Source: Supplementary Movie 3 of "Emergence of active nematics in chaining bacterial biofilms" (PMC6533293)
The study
The authors grow B. subtilis from isolated bacteria on a flat agar surface, film the colonies by time-lapse fluorescence microscopy, and compare them with mechanical simulations of growing elastic filaments, to study how mechanics and cell alignment are related.

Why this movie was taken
It is a second example of biofilm growth by the chaining strain BAK47 (laboratory strain 168, whose divided cells stay attached end to end) on 1.5% agar at 21 °C. All cells express sfGFP from a constitutive promoter (Pveg), shown in greyscale, so bright means bacteria. Single panel, fluorescence stereomicroscope, no cover glass. The methods give 15 min between images and a typical run of 1 day, with plates incubated about 12 h before imaging; the interval for this file is not stated separately. Exposure was adapted to colony size, so brightness may not be comparable between frames. No clock or scale bar is visible in the frames seen.

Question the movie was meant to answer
How do the shape of the colony and the arrangement of its cell chains change as it grows on agar?

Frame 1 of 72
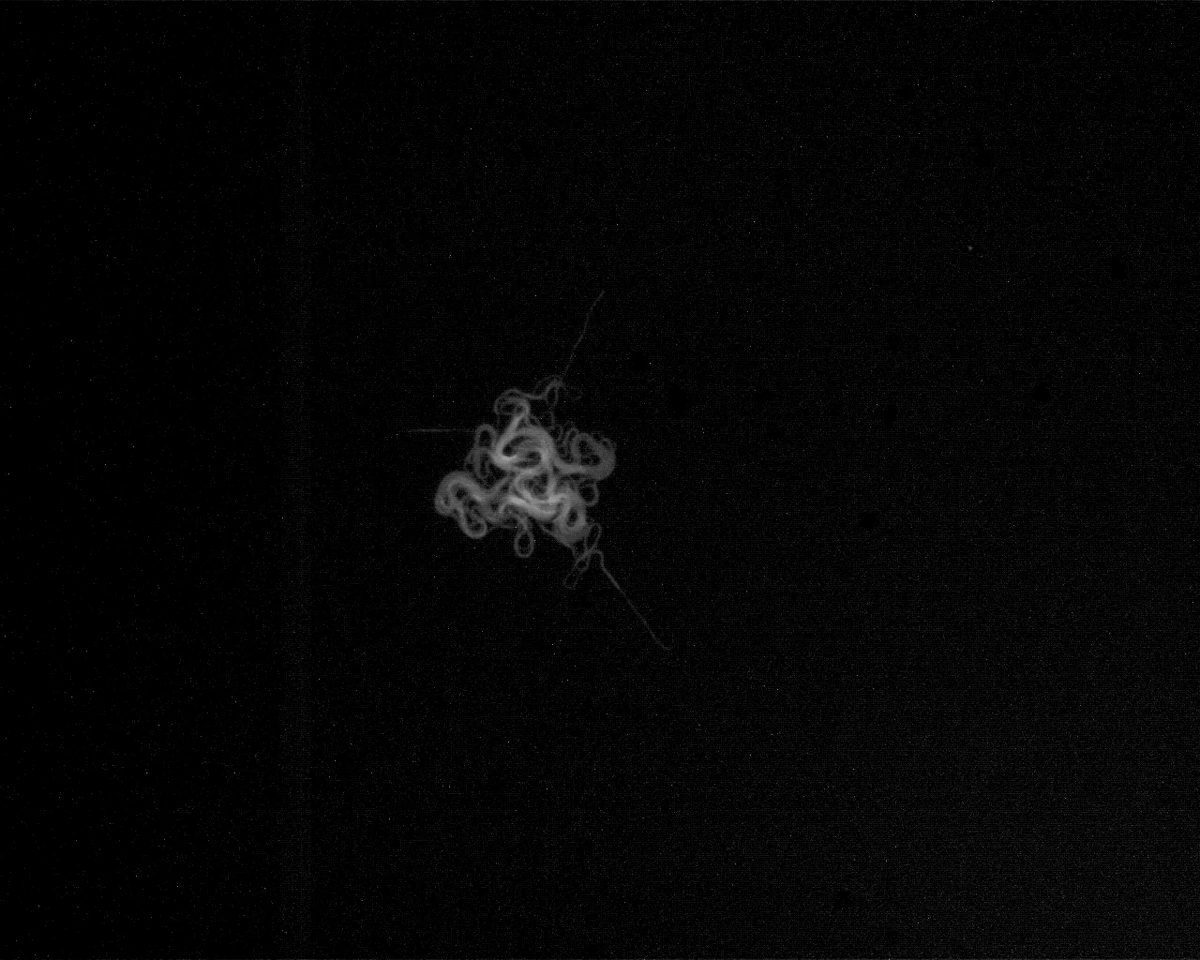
This colony is a population of rod-shaped Bacillus subtilis whose sister cells finish division but stay joined through their walls, so each lineage grows as a long, flexible filament. In B. subtilis generally, chaining reflects low activity of the autolysins that split the septal wall. Because cells along a chain can all elongate, its middle must push its ends outward against drag and adhesion from the agar; beyond a certain length, compression should buckle the chain faster than its ends can slide away. The experiment asks how this repeated buckling shapes the colony and its cell alignment as growth continues.

The colony has already passed from straight filament to folded mat during the earlier incubation. Its chains run side by side in curved bundles, with hairpins and open loops at the margin, so neighbouring cells are aligned locally but the colony has no common direction. Pveg-sfGFP marks all cells, and the brighter core probably means more densely packed or overlapping chains rather than higher expression. Three thin, nearly straight strands reach onto bare agar, perhaps free ends still relieving compression by sliding. An unbroken chain has only two ends, so three suggest breakage, several founders or a tightly doubled hairpin.

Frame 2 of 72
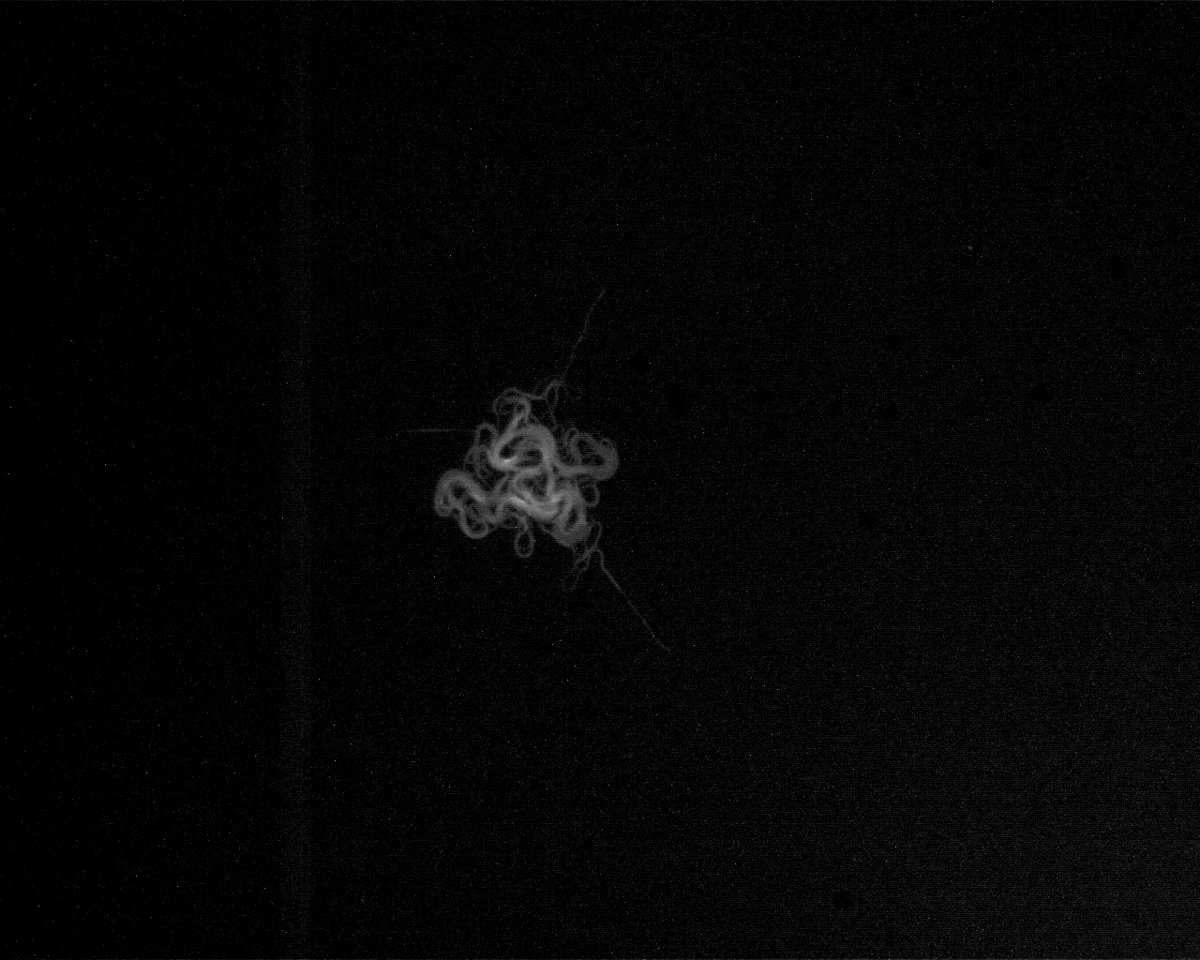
The chains probably kept elongating, but the colony took up most of the new length by small adjustments of existing folds rather than by making new ones. The rounded lobe on one flank bulges slightly farther onto the agar and the bundles in the core shift a little, while the marginal hairpins and loops keep their identities. So small a change fits a short interval at 21 °C, when growth should add only a modest fraction to each chain.

The three outlying strands show no clear advance at their tips. This weakens my earlier suggestion that they are free ends sliding outward. Their cells may be held by adhesion and friction, so that any elongation there would feed compression back toward the bends at their bases, or they may be growing slowly; one interval cannot decide. The whole colony is slightly dimmer, which cannot be read as lower sfGFP because exposure may differ.

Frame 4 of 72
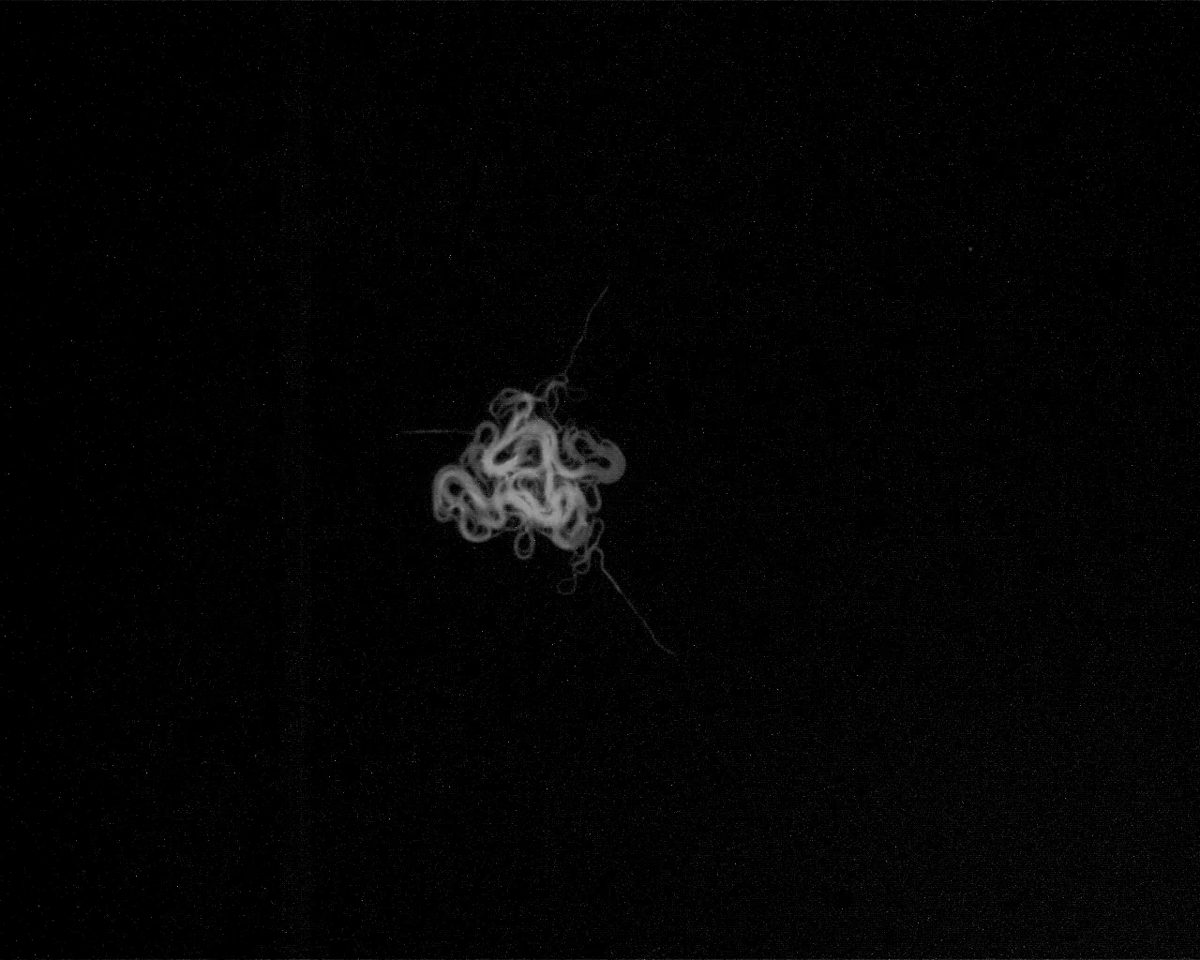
The chains are elongating faster than the colony can spread, so most of the new length goes into existing bends. The same rounded flank lobe that bulged before pushes farther onto the agar and its band looks fuller, while the opposite flank barely moves. In the core, an arched bundle becomes more angular as its limbs shift, yet the main folds remain recognisable. This fits compression amplifying bends that already exist, since a curved bundle resists further bending less than its neighbours resist being pushed aside. The bundles also look broader, perhaps because chains are packing side by side, though brighter exposure could exaggerate this.

All three outlying strands now reach slightly farther outward, so my idea that they were held in place was too strong: they probably elongate or slide slowly, although better visibility of their dim tips may contribute. They stay nearly straight, suggesting that compression there is still too low to buckle them.

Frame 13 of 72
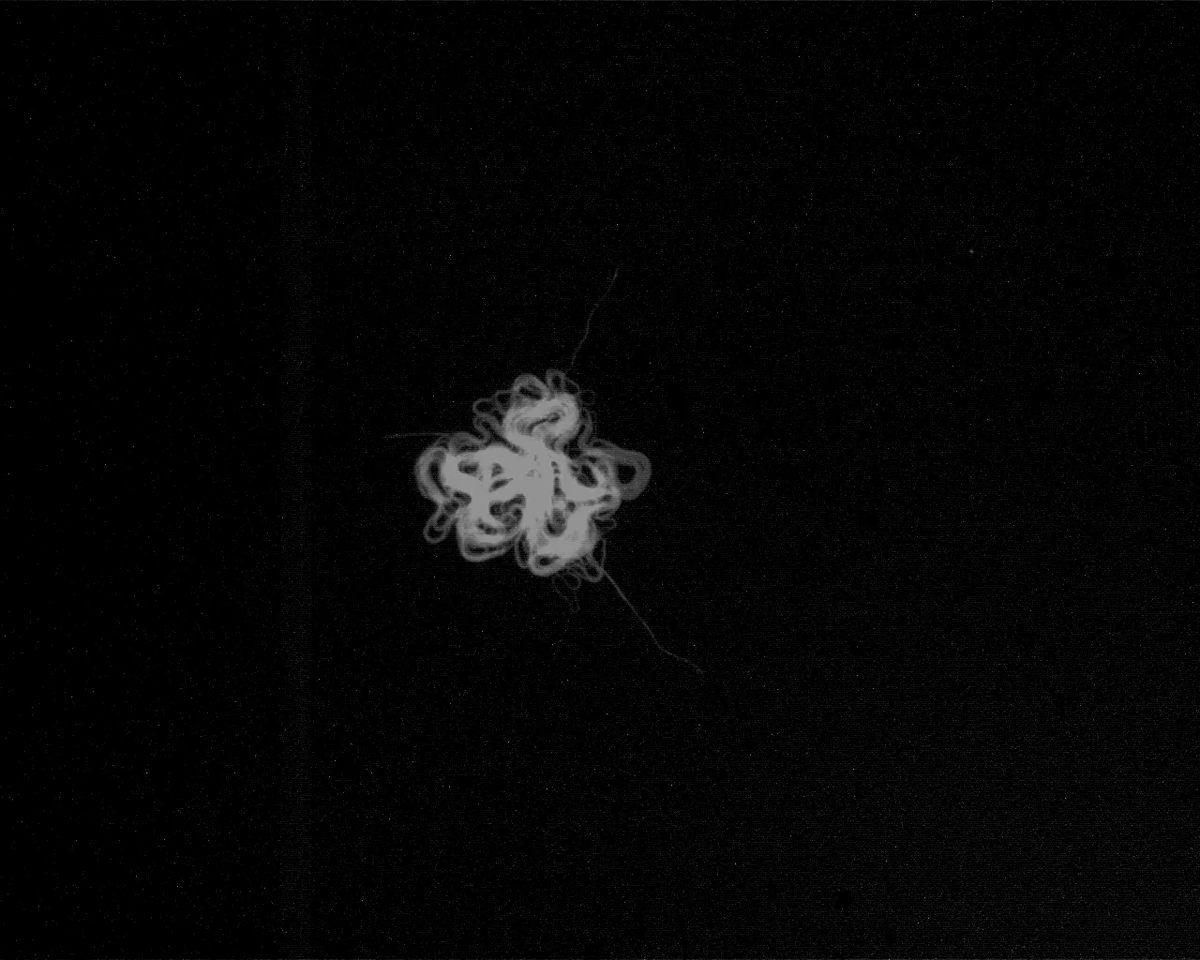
The colony is now folding its existing folds. The arched core bundle bends over at its crown into a tight hook while its limbs draw together, as expected if the elongating chains in it are compressed between growing neighbours and buckle as a group. Chains lying side by side thus keep their local alignment while the colony's overall order becomes more convoluted. This goes beyond the enlargement of existing bends I described earlier.

Bundles also swell into the gaps between them, and the margin overtakes several thin loops and covers the strand bases, so the outline becomes fuller and more compact. Overlap into a second layer is possible, but the core signal is nearly flat, probably clipped, so it cannot show thickness.

The three strands' tips advance again, which supports slow elongation or sliding. The longest strand advances most and now undulates more, perhaps an early sign of compression against drag from the agar.

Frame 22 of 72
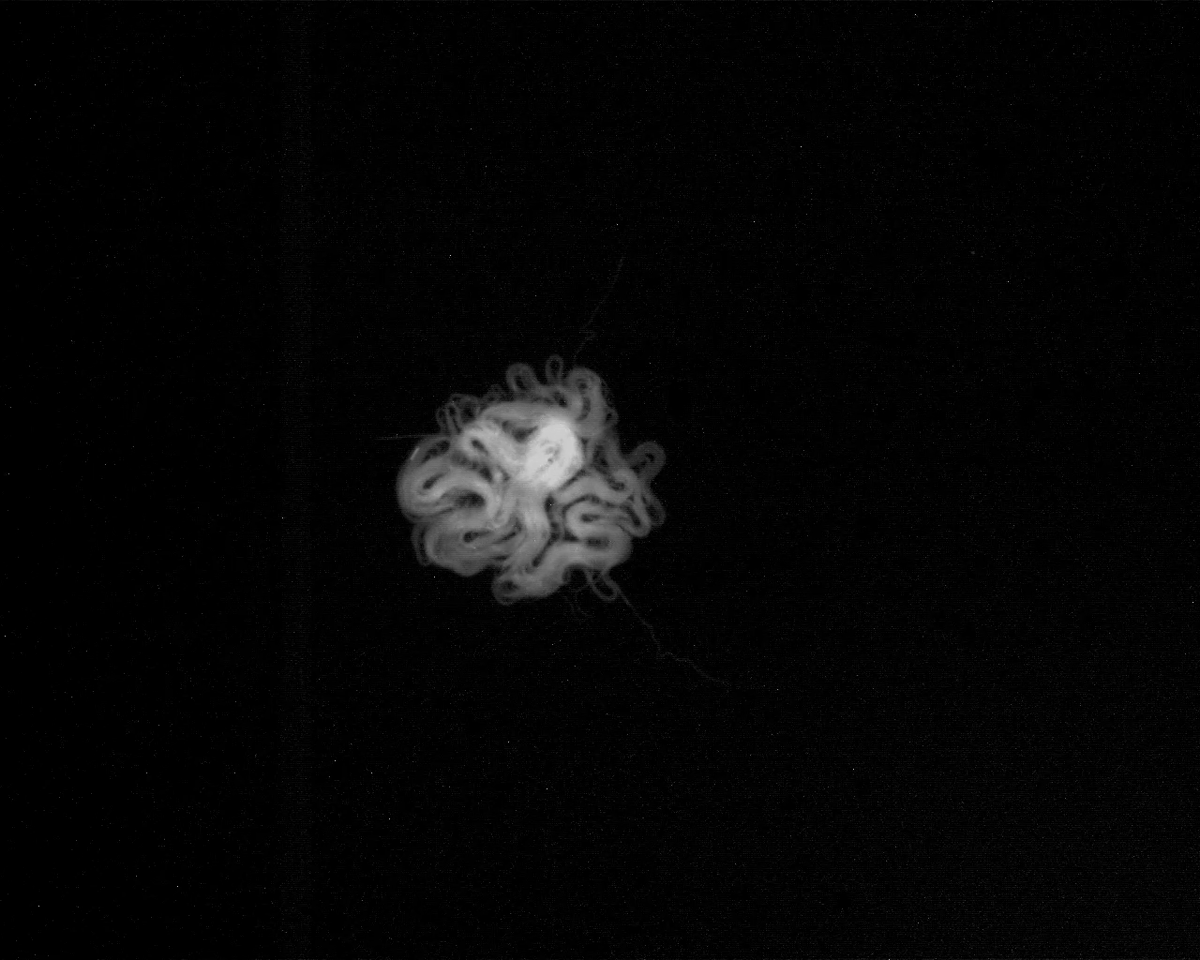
The colony is probably stacking chains where compression is greatest. Near its centre, where several thick bundles converge, a compact patch about twice as bright as the colony average already stands out at frame 16, as soon as a lower exposure ends the clipping, and then becomes rounder and slightly brighter relative to the rest. That contrast within one image cannot come from exposure, so chains there are probably buckling out of the plane or lying in a second layer, although tighter packing could contribute. Its start remains hidden by the earlier clipping.

From frame 16 on, total fluorescence rises by about half while area rises by only about a quarter, as expected if folding, packing and layering absorb much of the new chain length. One flank bundle tightens into an S-shaped meander of nearly parallel limbs, and the broad marginal loop beside it narrows and crumples as the colony fills in behind it.

The longest strand kinks along its length while its tip advances, and a second strand folds into a tight zigzag roughly a quarter to a third of the way out from its base, leaving its outer part straight. This supports my suggestion of compression: these cells elongate faster than drag lets the strands slide, and compression should be lowest near a free end.

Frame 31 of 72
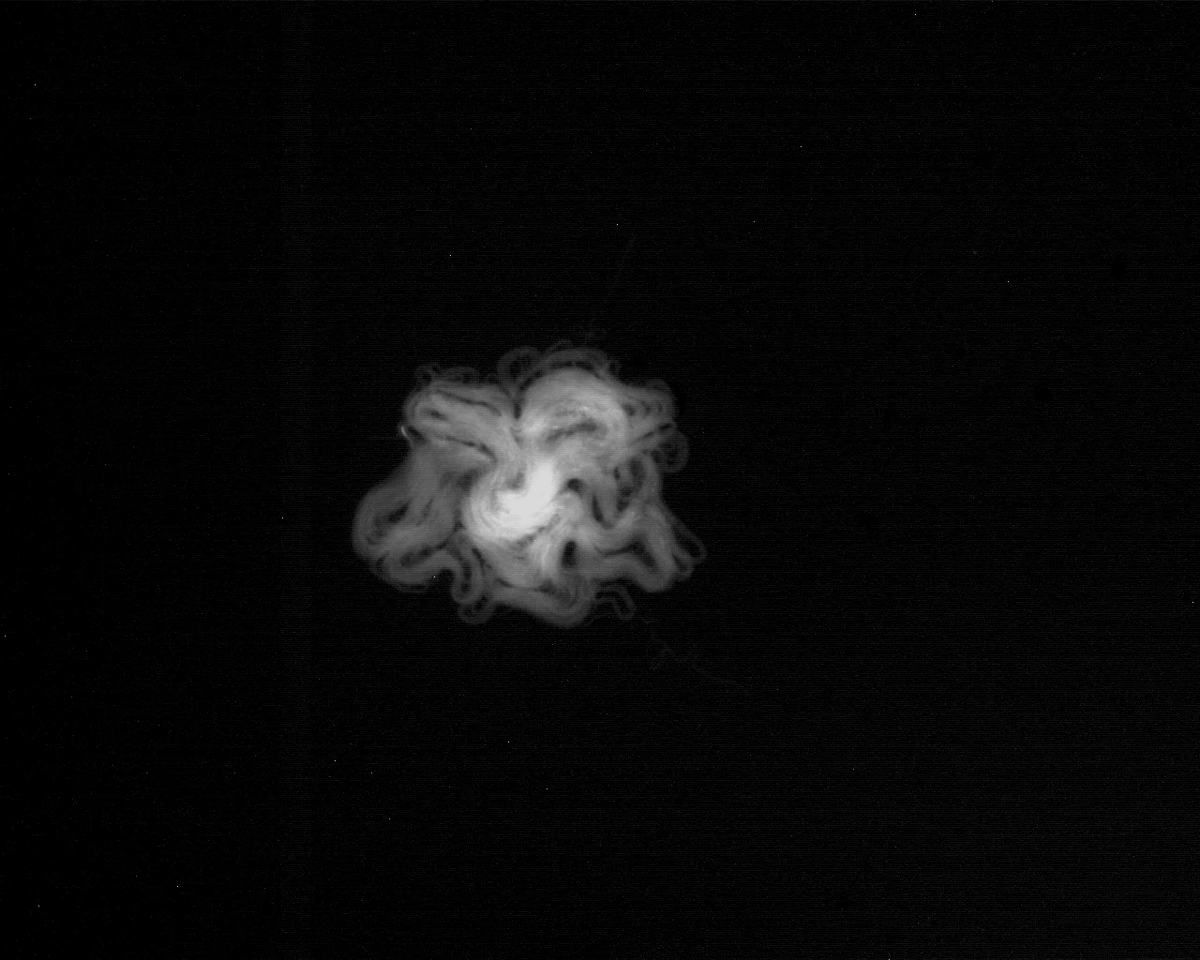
The growing chains are now rearranging the colony's core as a whole, with bundles sliding and rotating together rather than only folding more tightly. The bright, rounded patch loosens into a broad arch, while the brightest region shifts to the neighbouring junction of bundles and curls into a swirl. Cells there are probably stacked or tightly packed as elongating bundles push in from several sides. My earlier picture of stacking at one site needs extending: the dense region moves, perhaps because stacked chains slide or topple over the layer below.

This push seems to reach the margin. The S-shaped meander is displaced outward and partly opened, and flank lobes advance with clefts between them, so the colony widens more along one axis than the other. Chains remain locally parallel as they turn around the swirl.

The margin overtakes about half of the exposed length of one outlying strand, whose tip still lies ahead. The other two tips still advance. The longest strand's kinks sharpen into small hooks, and the second strand's zigzag becomes a compact stack of back-and-forth loops beneath a straight outer stretch. Compression thus appears to feed existing kinks rather than spread new ones evenly along the strand.

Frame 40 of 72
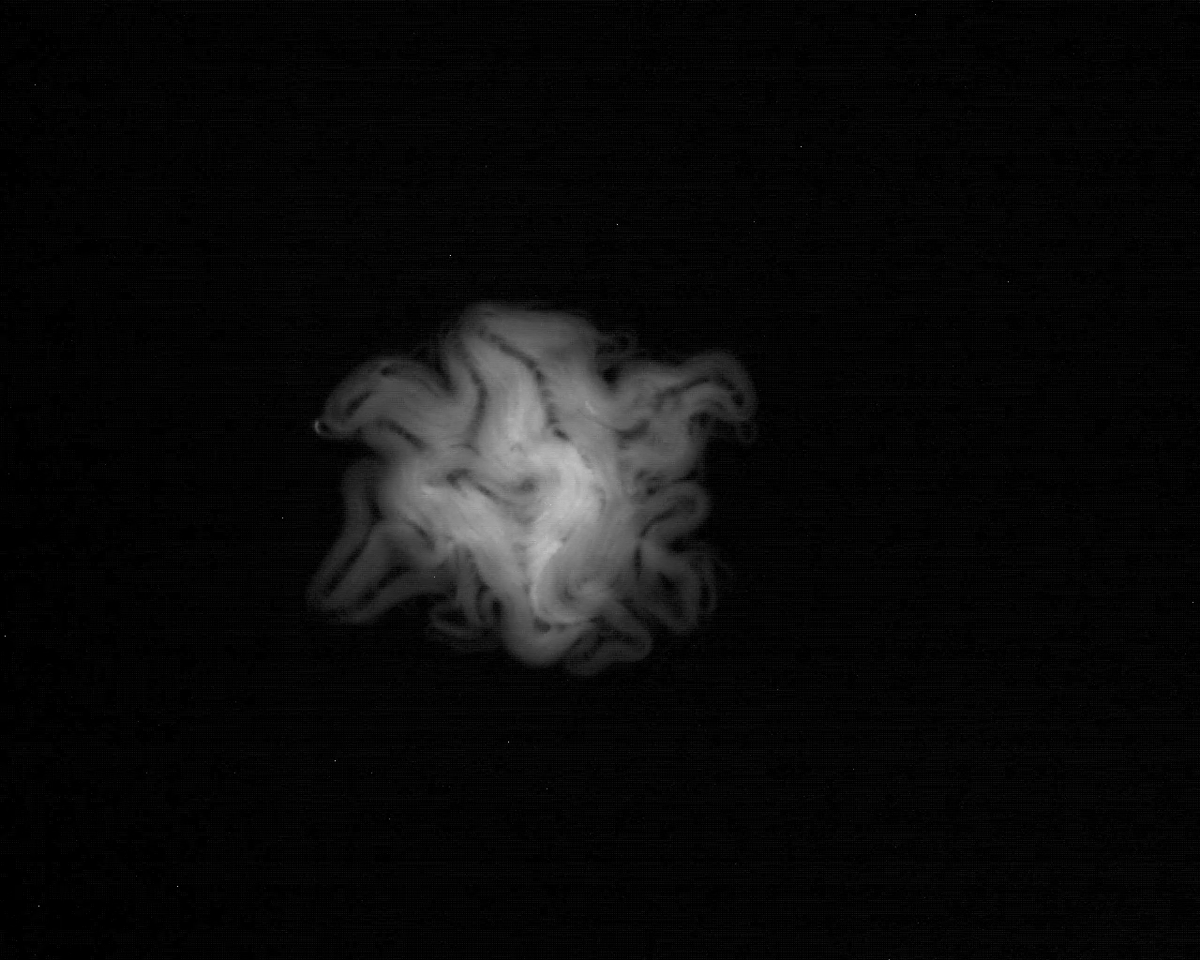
The colony is now turning its internal growth into spreading as well as folding. The swirl in the core first widens, then unwinds into broad, angular bundles that extend toward the margin. The dense region becomes more spread out relative to its surroundings, probably because stacked or compressed chains are pushed into the space opened by the expanding colony. The colony becomes a quarter to a third longer and wider and gains about 60% in area, so my earlier view that folding absorbs most new length no longer describes this phase.

Expansion is uneven. Flank folds lengthen into finger-like, doubled-back lobes, and a tiny bright loop at one lobe's tip travels outward with it, suggesting that inner growth pushes the margin out bodily. Elsewhere a broad bundle front overtakes the thin edge loops. Chains remain aligned within bundles, while dark seams separate neighbouring ones. Two outlying strands can still be traced faintly ahead of the margin until about frame 35, then fade where they lie. Exposure probably falls over the same period, so they are more likely lost to view than overrun, detached or dead.

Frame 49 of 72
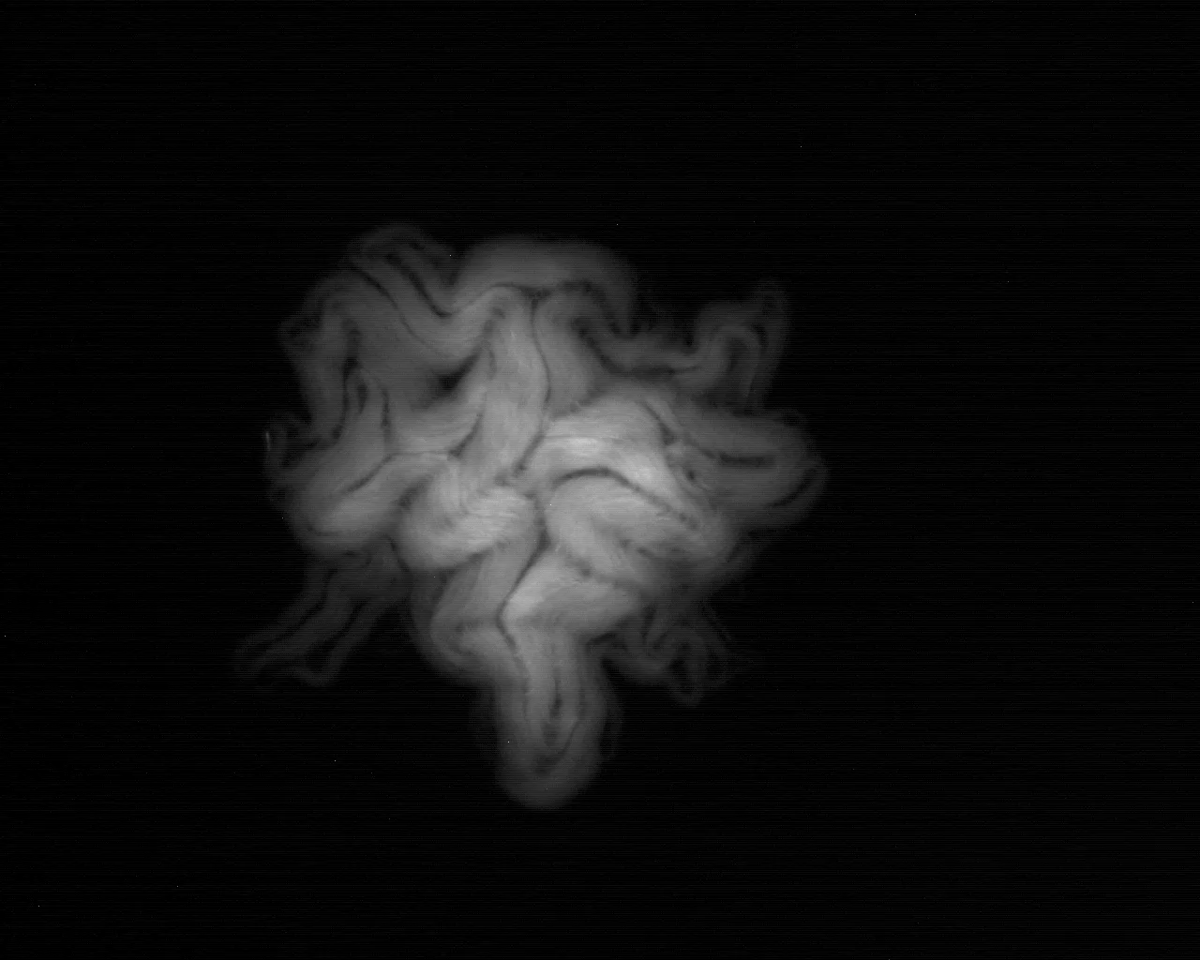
The colony is now spreading and refolding together, because growth throughout its interior both pushes the margin outward and recompresses the core. Its area grows by about 80%, and chains continue to curve in parallel within thickening bundles. One broad hairpin at the margin is driven outward as a rounded tongue, passing the thin loops beside it; thicker bundles probably transmit more push and resist buckling better than single loops.

In the core, the bundles that had opened out buckle again into a tight zigzag, mostly late in the interval, and the bright zone breaks up into several folds. Sharp dark seams run between them, probably grooves where rounded, multilayered bundles meet with few cells. A darker gap opens where bundles diverge on one flank, then narrows as they press together.

The two-limbed flank finger lengthens but crumples, and its base is crowded by a swelling bundle. The core's unwinding in my earlier note was therefore a temporary release between rounds of folding, although the faster spreading that came with it continues.

